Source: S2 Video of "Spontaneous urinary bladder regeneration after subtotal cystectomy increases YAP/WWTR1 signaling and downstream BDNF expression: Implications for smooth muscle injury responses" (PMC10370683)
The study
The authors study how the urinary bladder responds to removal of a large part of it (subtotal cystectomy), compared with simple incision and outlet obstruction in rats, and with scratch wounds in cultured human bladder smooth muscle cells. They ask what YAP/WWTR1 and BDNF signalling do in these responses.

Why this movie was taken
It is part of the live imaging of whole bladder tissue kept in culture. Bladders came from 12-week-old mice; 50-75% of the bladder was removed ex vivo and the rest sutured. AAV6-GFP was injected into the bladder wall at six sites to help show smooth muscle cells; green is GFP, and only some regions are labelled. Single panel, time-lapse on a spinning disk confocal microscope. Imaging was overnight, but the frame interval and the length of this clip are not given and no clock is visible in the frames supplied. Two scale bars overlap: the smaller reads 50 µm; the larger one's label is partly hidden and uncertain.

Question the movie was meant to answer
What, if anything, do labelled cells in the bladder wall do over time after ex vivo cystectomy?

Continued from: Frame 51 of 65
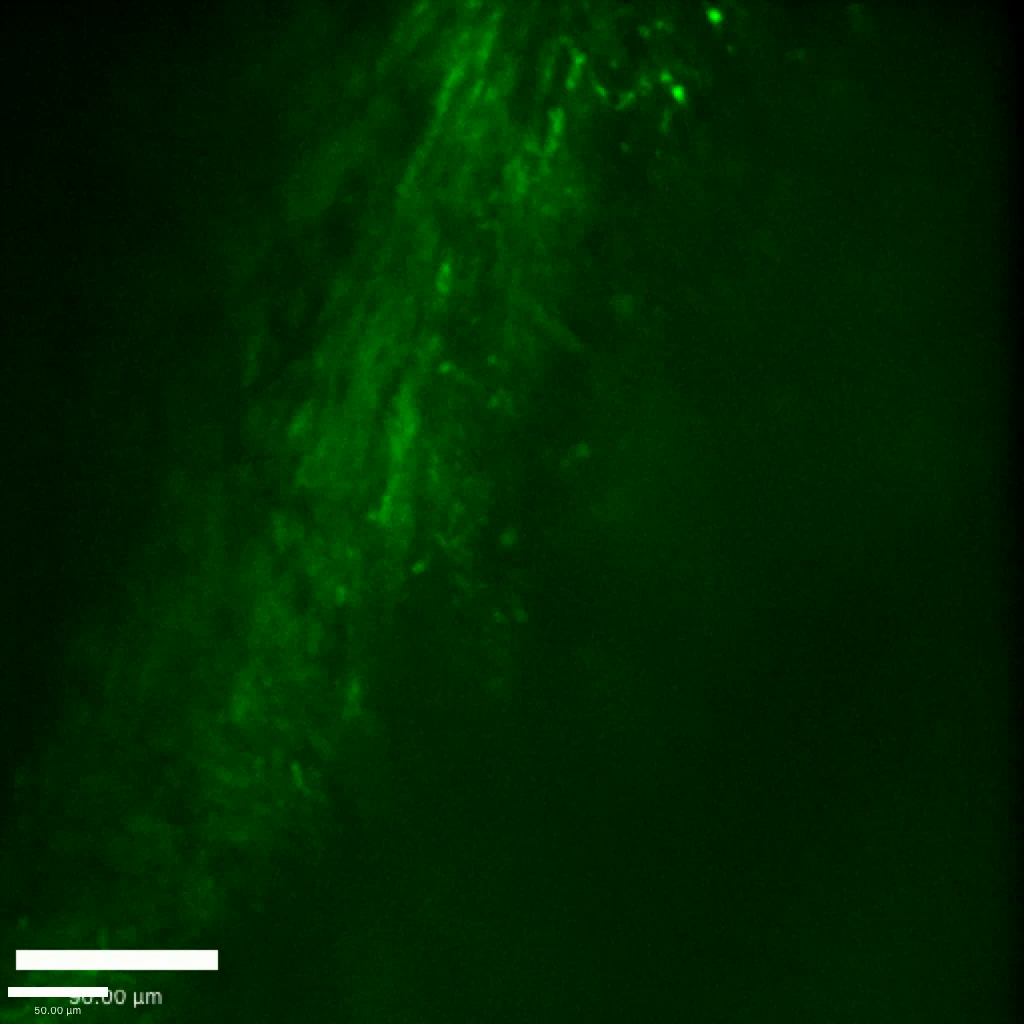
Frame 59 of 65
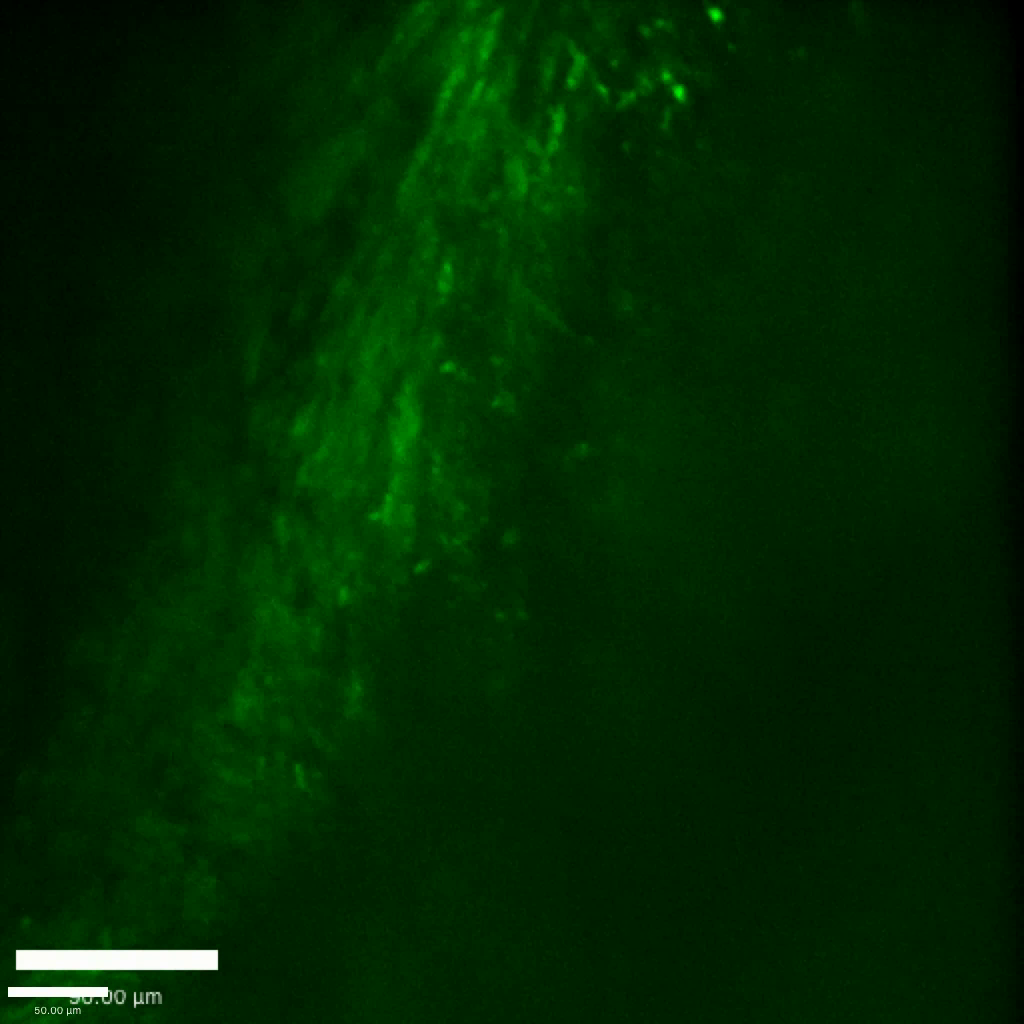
The detrusor bundle makes little net progress along its fibre axis: its spindle-like segments and flank bodies end within about 1-1.5 µm of their earlier places, shifted mainly sideways. It does not simply stop. The middle and lower bundle first slips back by up to about 1 µm, then moves forward again. A small back-and-forth like this is hard to get from matrix creep alone; relaxing and returning muscle tone elsewhere, or stage movement, would fit better.

The oblique strand beside the upper-middle bundle narrows and sharpens, briefly shows a thin, faint tip reaching a little farther out, and then its brightest stretch lies about 10 µm closer to the bundle than before. A process being withdrawn could look like this. So could a slanted fibre crossing the focal plane, with the in-focus part sliding along it, and the changing detail nearby favours that: the kinked strand across the upper bundle partly disappears, and a blurred segment there looks rounded, then elongated, without changing neighbours. No labelled cell leaves the bundle, though movement in depth would be hard to detect.

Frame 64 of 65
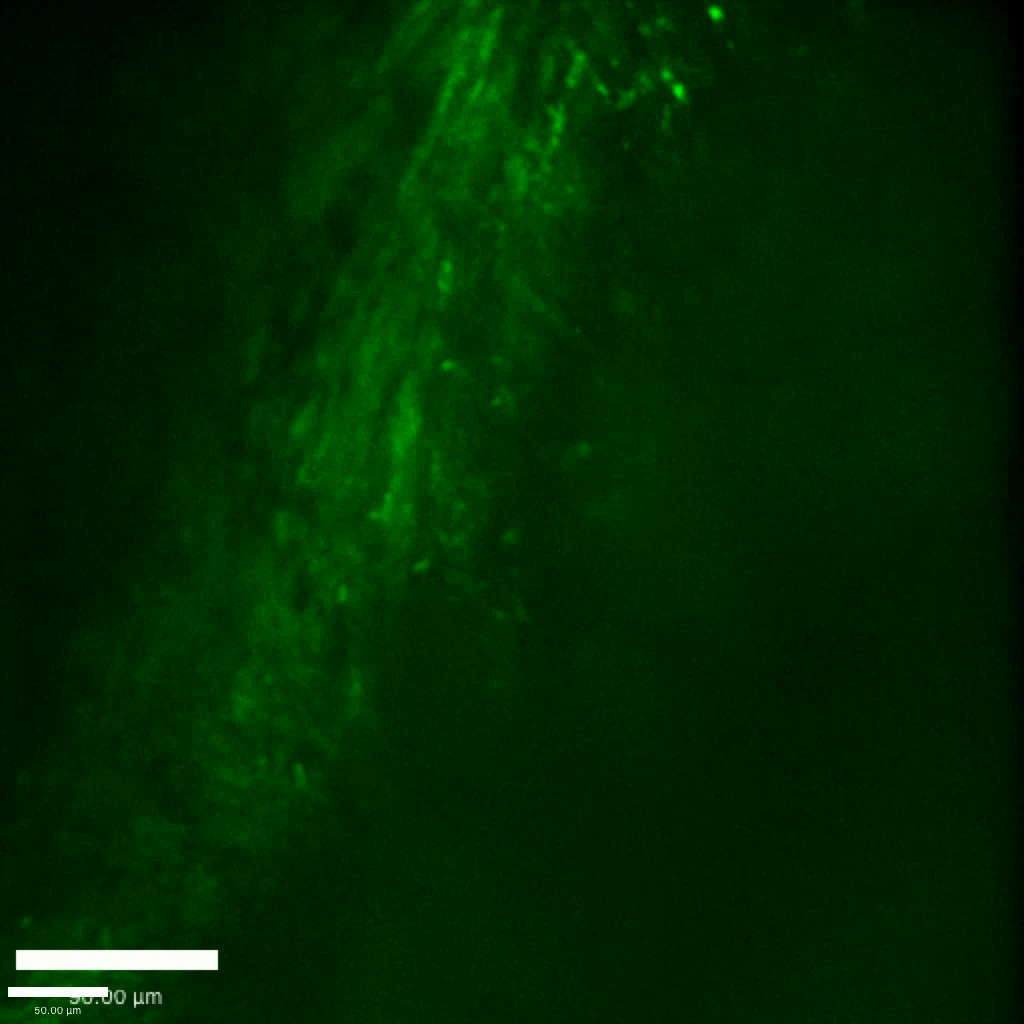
The detrusor bundle is still edging along its fibre axis near the end of the clip. Its spindle-like segments and flank bodies move forward by about 0.3-1 µm with no rebound, so the tension or drift that carries it has not clearly ended, and the overall spacing along its length holds.

The oblique strand beside the upper-middle bundle does not vanish: its inner part stays as distinct as before, while its outer part dims and the brightest stretch lies several micrometres closer to the bundle. Some small flank bodies dim while others stay bright. That fits an oblique fibre shifting through focus better than GFP being lost throughout the tissue, although slow withdrawal of a process cannot be excluded.

Across the clip, these labelled cells, probably smooth muscle, moved with the wall. Some strands slid 2-3 µm relative to others along the bundle, but no cell visibly left its neighbours. The clip holds only 16 different images, so brief contractions could be missed. Nor does it rule out migration by unlabelled cells, in depth or nearer the cut edge, or YAP/WWTR1 or BDNF signalling, which GFP does not report.

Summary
The detrusor works as bundles of smooth muscle cells tied into a shared collagen and elastin matrix, so force from cutting, suturing or contraction passes through the wall as a whole. One GFP-labelled bundle, probably smooth muscle, keeps its fibre alignment throughout. It first steps about 1.5 µm sideways by frame 9 and back again by frame 12. It is then carried along its own axis, with a slower sideways swing that builds from about frame 25. The carriage is about 2 µm by frame 12, several more by frame 38, a further 3-4 µm by frame 51, and about 1 µm by frame 64, with a brief backward slip near frame 55. The total is roughly 10-13 µm. The larger scale bar's partly hidden label matches the 90 µm label of the paper's companion GFP movie, so the two bars agree to within about 11%. Distances from end to end of the bundle stay within about 1%, so this stretch as a whole shows no sustained shortening. Inside it, strands slide by 2-3 µm relative to one another. Matrix creep, muscle tone elsewhere and stage drift all remain possible. Strands and rounded outlines come and go, mostly as the depth in view changes. The 65 frames hold only 16 different images, each repeated about four times. Clock times are unavailable, so only frame numbers can be given.

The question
The movie answers this only partly. The labelled cells it can follow move with the bladder wall and keep their neighbours; frames 1, 12, 38, 51 and 64 show the same spindle-like segments and flank bodies in nearly the same arrangement. No labelled cell is seen migrating out or dividing, and the bundle does not shorten overall, though its parts move by slightly different amounts. The only candidate for cell outgrowth, an oblique strand first traced at frames 42-45 and distinct from frame 46, does not advance: its brightest part shifts toward the bundle and is still visible at frame 64. The cut edge is not identifiable, there is no uncut control here, and movement in depth, brief twitches and unlabelled cells would be missed. GFP does not report YAP/WWTR1 or BDNF activity.

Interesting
1. The bundle does not move as a rigid block. From frame 1 to 64, a spindle-like segment in its middle draws about 2-2.5 µm closer to the top of the bundle (roughly 2% of that distance) and about 3 µm away from the large spindle-like segment below (3-4%), mostly building up gradually. The middle and lower parts also swing sideways about 2-3 µm more than the upper end. This could be local contraction balanced by stretch next to it, strands slipping past each other under uneven tension, or tilt in depth. I am fairly sure of the movement, but not of its cause. Fixed beads on the dish, uncut bladders, z-stacks and a muscle relaxant would separate these.

2. The compact flank bodies keep their places for the whole clip, so they are probably embedded in the matrix. They could be interstitial cells, resident macrophages, nerve or vessel fragments, or autofluorescent debris. Their identity is uncertain; spectral imaging and staining for PDGFRα, F4/80, neuronal and endothelial markers would test it.

3. The oblique strand (frames 42-64) appears outer part first, and its brightest part then moves step by step toward the bundle. That suits a slanted muscle cell or fibre passing through focus, perhaps linking neighbouring bundles and sharing load after cutting. A process being withdrawn would look similar and is not excluded. Confidence is low; z-stacks with a membrane label and second-harmonic imaging of collagen would decide.

